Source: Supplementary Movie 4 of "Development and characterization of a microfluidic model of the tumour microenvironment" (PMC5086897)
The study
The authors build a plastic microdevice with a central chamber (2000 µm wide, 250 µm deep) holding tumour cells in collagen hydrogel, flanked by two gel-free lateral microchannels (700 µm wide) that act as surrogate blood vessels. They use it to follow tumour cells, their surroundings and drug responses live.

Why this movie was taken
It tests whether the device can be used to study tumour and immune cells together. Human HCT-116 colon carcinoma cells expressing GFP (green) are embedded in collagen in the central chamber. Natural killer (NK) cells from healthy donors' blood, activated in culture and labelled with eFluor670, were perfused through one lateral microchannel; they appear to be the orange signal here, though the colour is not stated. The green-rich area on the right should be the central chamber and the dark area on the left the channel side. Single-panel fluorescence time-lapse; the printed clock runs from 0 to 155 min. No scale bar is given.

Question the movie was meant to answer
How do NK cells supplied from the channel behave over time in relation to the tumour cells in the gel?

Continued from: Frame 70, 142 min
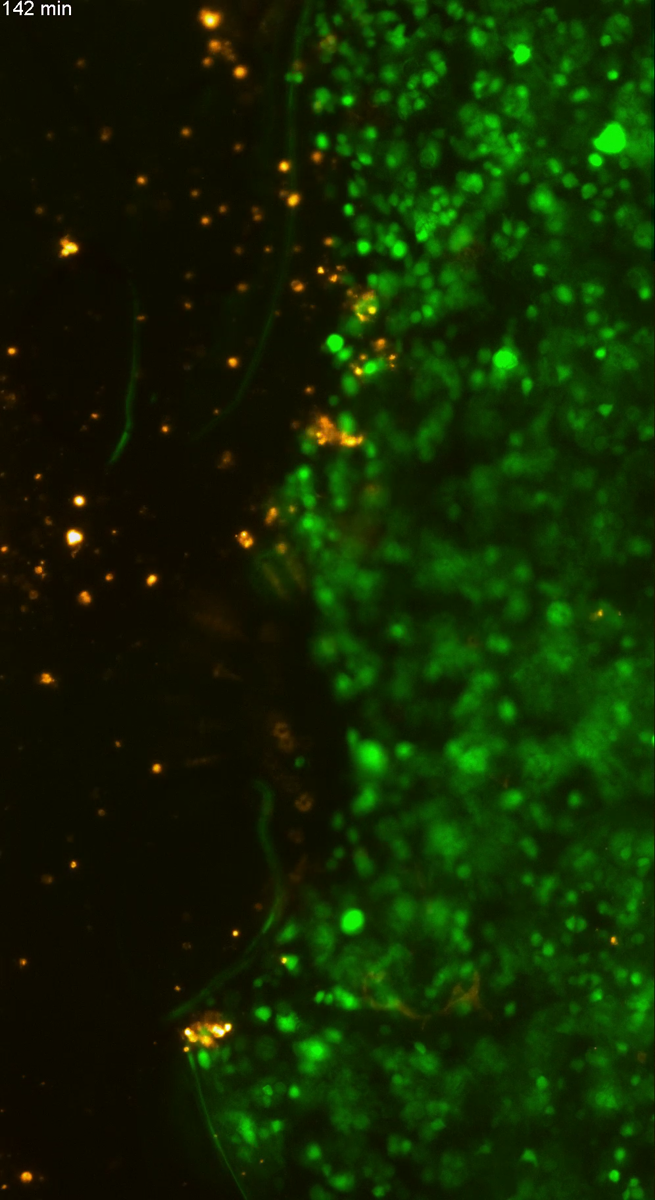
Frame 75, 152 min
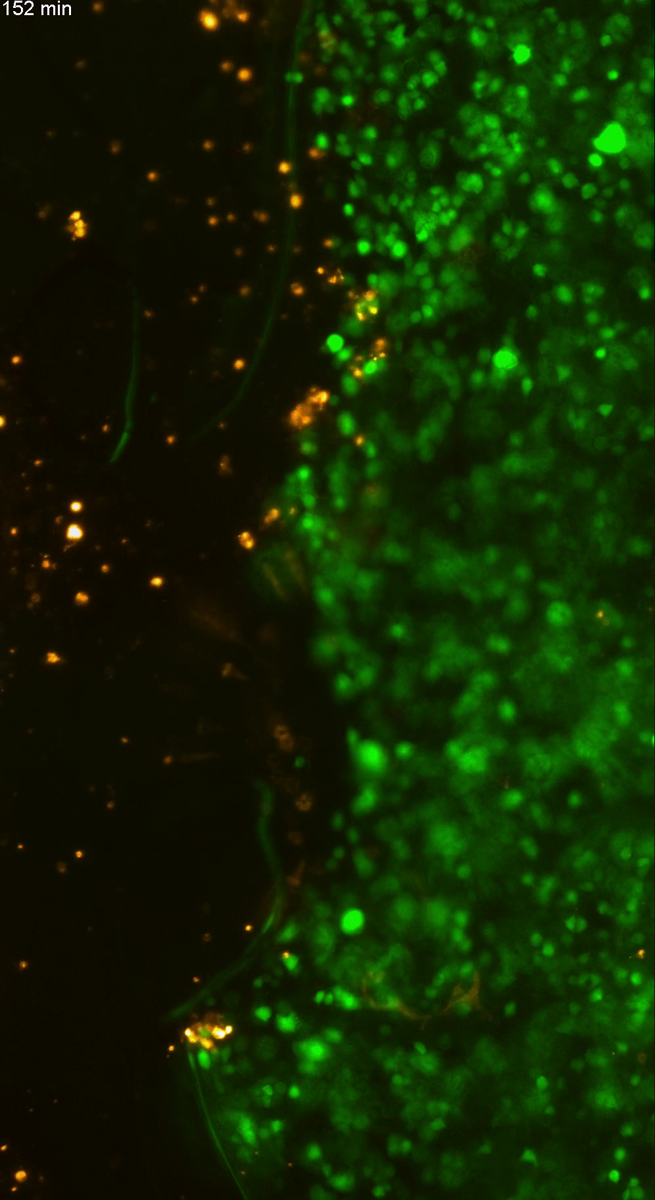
The NK gathering at the upper margin turns out to be a reversible engagement. The spread mass keeps its place over the tumour cells until about 147 min. It then arches by 150 min and swings diagonally toward the channel by 152 min, uncovering GFP-bright tumour cells. One small labelled body stays where the mass's gelward end had been, probably an NK cell left behind. Sudden release with one part retained fits NK cells moving together while some contacts hold, although weak flow could pivot a loosely attached clump. The arrest I described at 142 min was therefore temporary. Because the GFP layer appears to be a still, the uncovered cells' brightness does not tell us whether they survived.

Inside the tumour, the deep labelled body moves another two to three cell diameters gelward while a speck stays fixed, and late in the interval another body elsewhere over the tumour moves the same way. Shared transport remains at least as likely as migration. In the far channel, the tightened cluster loosens and elongates while climbing, so its compaction is also reversible. Most free NK cells drift only slightly gelward, and the lower clump largely holds.

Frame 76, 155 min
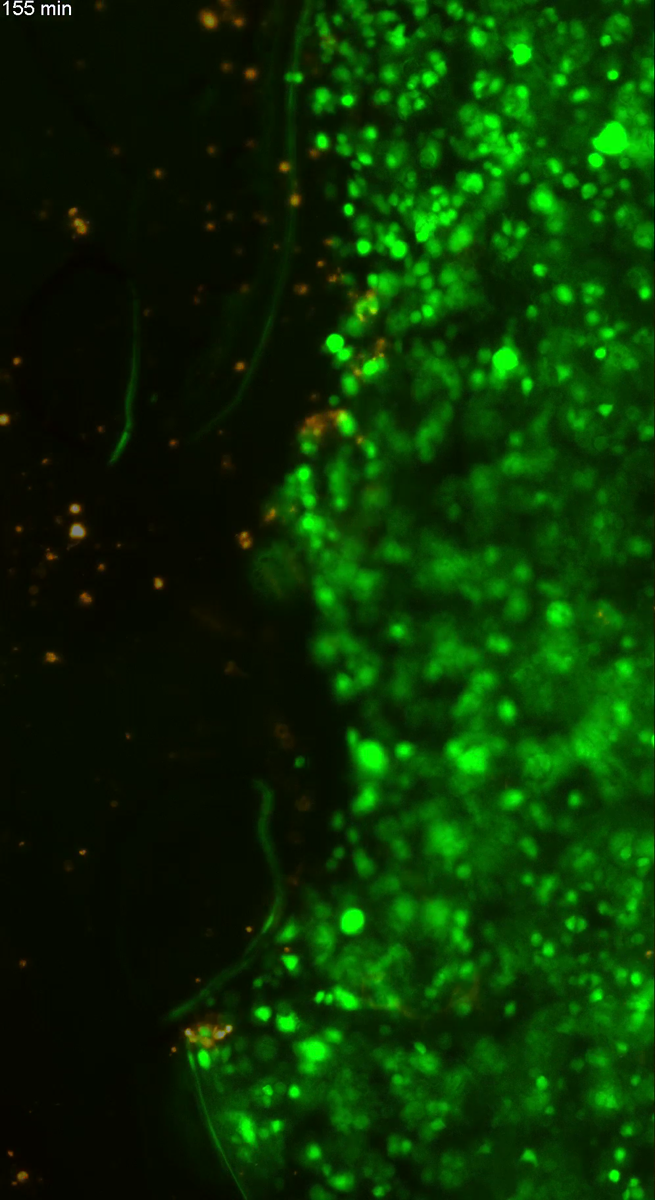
The NK gathering at the upper margin re-engages its targets, so the release I described at 152 min was brief. Within 3 min the mass turns from diagonal back to an arch, and its gelward end reaches onto a GFP-bright tumour cell while the small body left behind stays put. This repeated release and return fits NK cells held together and probing a target, although weak flow could rock a clump anchored at one point.

Inside the tumour, the deep labelled body gains nearly another cell diameter gelward while the speck stays fixed. Most free NK cells barely drift, and the lower clump holds. eFluor670 dims and GFP brightens across the whole field at once, with the GFP pattern otherwise as at 0 min. That points to changed exposure or display, not NK death or a tumour response.

By 155 min, NK cells have been delivered, accumulated and reversibly engaged at the margin, with few beyond it. Labelled area near the gel edge has risen by roughly two thirds since the first minutes while that in the channel has fallen by about a fifth. Whether tumour cells were killed is unknown, because the GFP layer shows no change that could report it.

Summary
Activated NK cells leave a surrogate vessel and meet HCT-116 cells at a collagen boundary, where transport and adhesion, perhaps with some crawling, decide who makes contact. At 0 min most NK cells are free in the channel, but clusters already touch the tumour margin. Free cells share an uneven gelward drift that slows over the movie, probably residual flow or convection. NK signal near the edge grows by roughly two thirds by 152 min. Labelled bodies over the tumour first run channelward and slow, turn gelward between about 15 and 40 min, then advance in parallel. At the lower edge a small group splits by 70 min and one member advances until 107 min while its companions linger. Mobile bodies are then thrown back together by 112 min and later resume. Margin clusters repeatedly spread, contract and shift over tumour cells. The upper one gathers neighbours by 135 min, swings away at 152 min and returns by 155 min. The GFP layer never changes and is most probably one still image.

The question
The movie answers this partly. NK cells drift toward the gel, gather at a few sites along its edge and overlie tumour cells reversibly (0, 32, 107 and 155 min), and a few pass over or into the tumour area. The authors describe this as penetration. Position supports that, but common directions, a joint reversal (107–112 min) and unknown depth leave active migration, chemotaxis and true entry into collagen unproven. By 155 min most NK cells are still in the channel or at the margin. Killing cannot be judged: the GFP layer carries no time information, and there is no death marker or NK-free control.

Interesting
1. Separate NK bodies over the tumour move as if sharing a current (0–40 and 107–112 min). The leader's run (62–107 min) is nearly straight, at about 4 µm/min for an assumed 10–11 µm cell. That speed is normal for human NK cells in collagen (mean 3.2 µm/min, PMC6650390), so speed does not settle the cause. I favour fluid transport, with moderate confidence; a shared attractant gradient would not explain the joint setback. Confocal z-stacks, inert beads and actin or ROCK inhibitors would test this.

2. NK clusters form, reshape and break up, often while staying on tumour cells (upper margin, 135–155 min). They may be probing as a group through homotypic adhesion, or rocking in flow. I am confident of the rearrangements, much less of the cause. LFA-1 blockade, stopped flow and synapse imaging (F-actin, perforin) would help.

3. NK cells accumulate at a few edge sites, including a lower clump that persists from 0 to 155 min. Gel geometry may trap them, or local tumour cells may attract or hold them. I favour trapping, with low confidence. Tumour-free gels, beads and chemokine-receptor blockade would separate these.

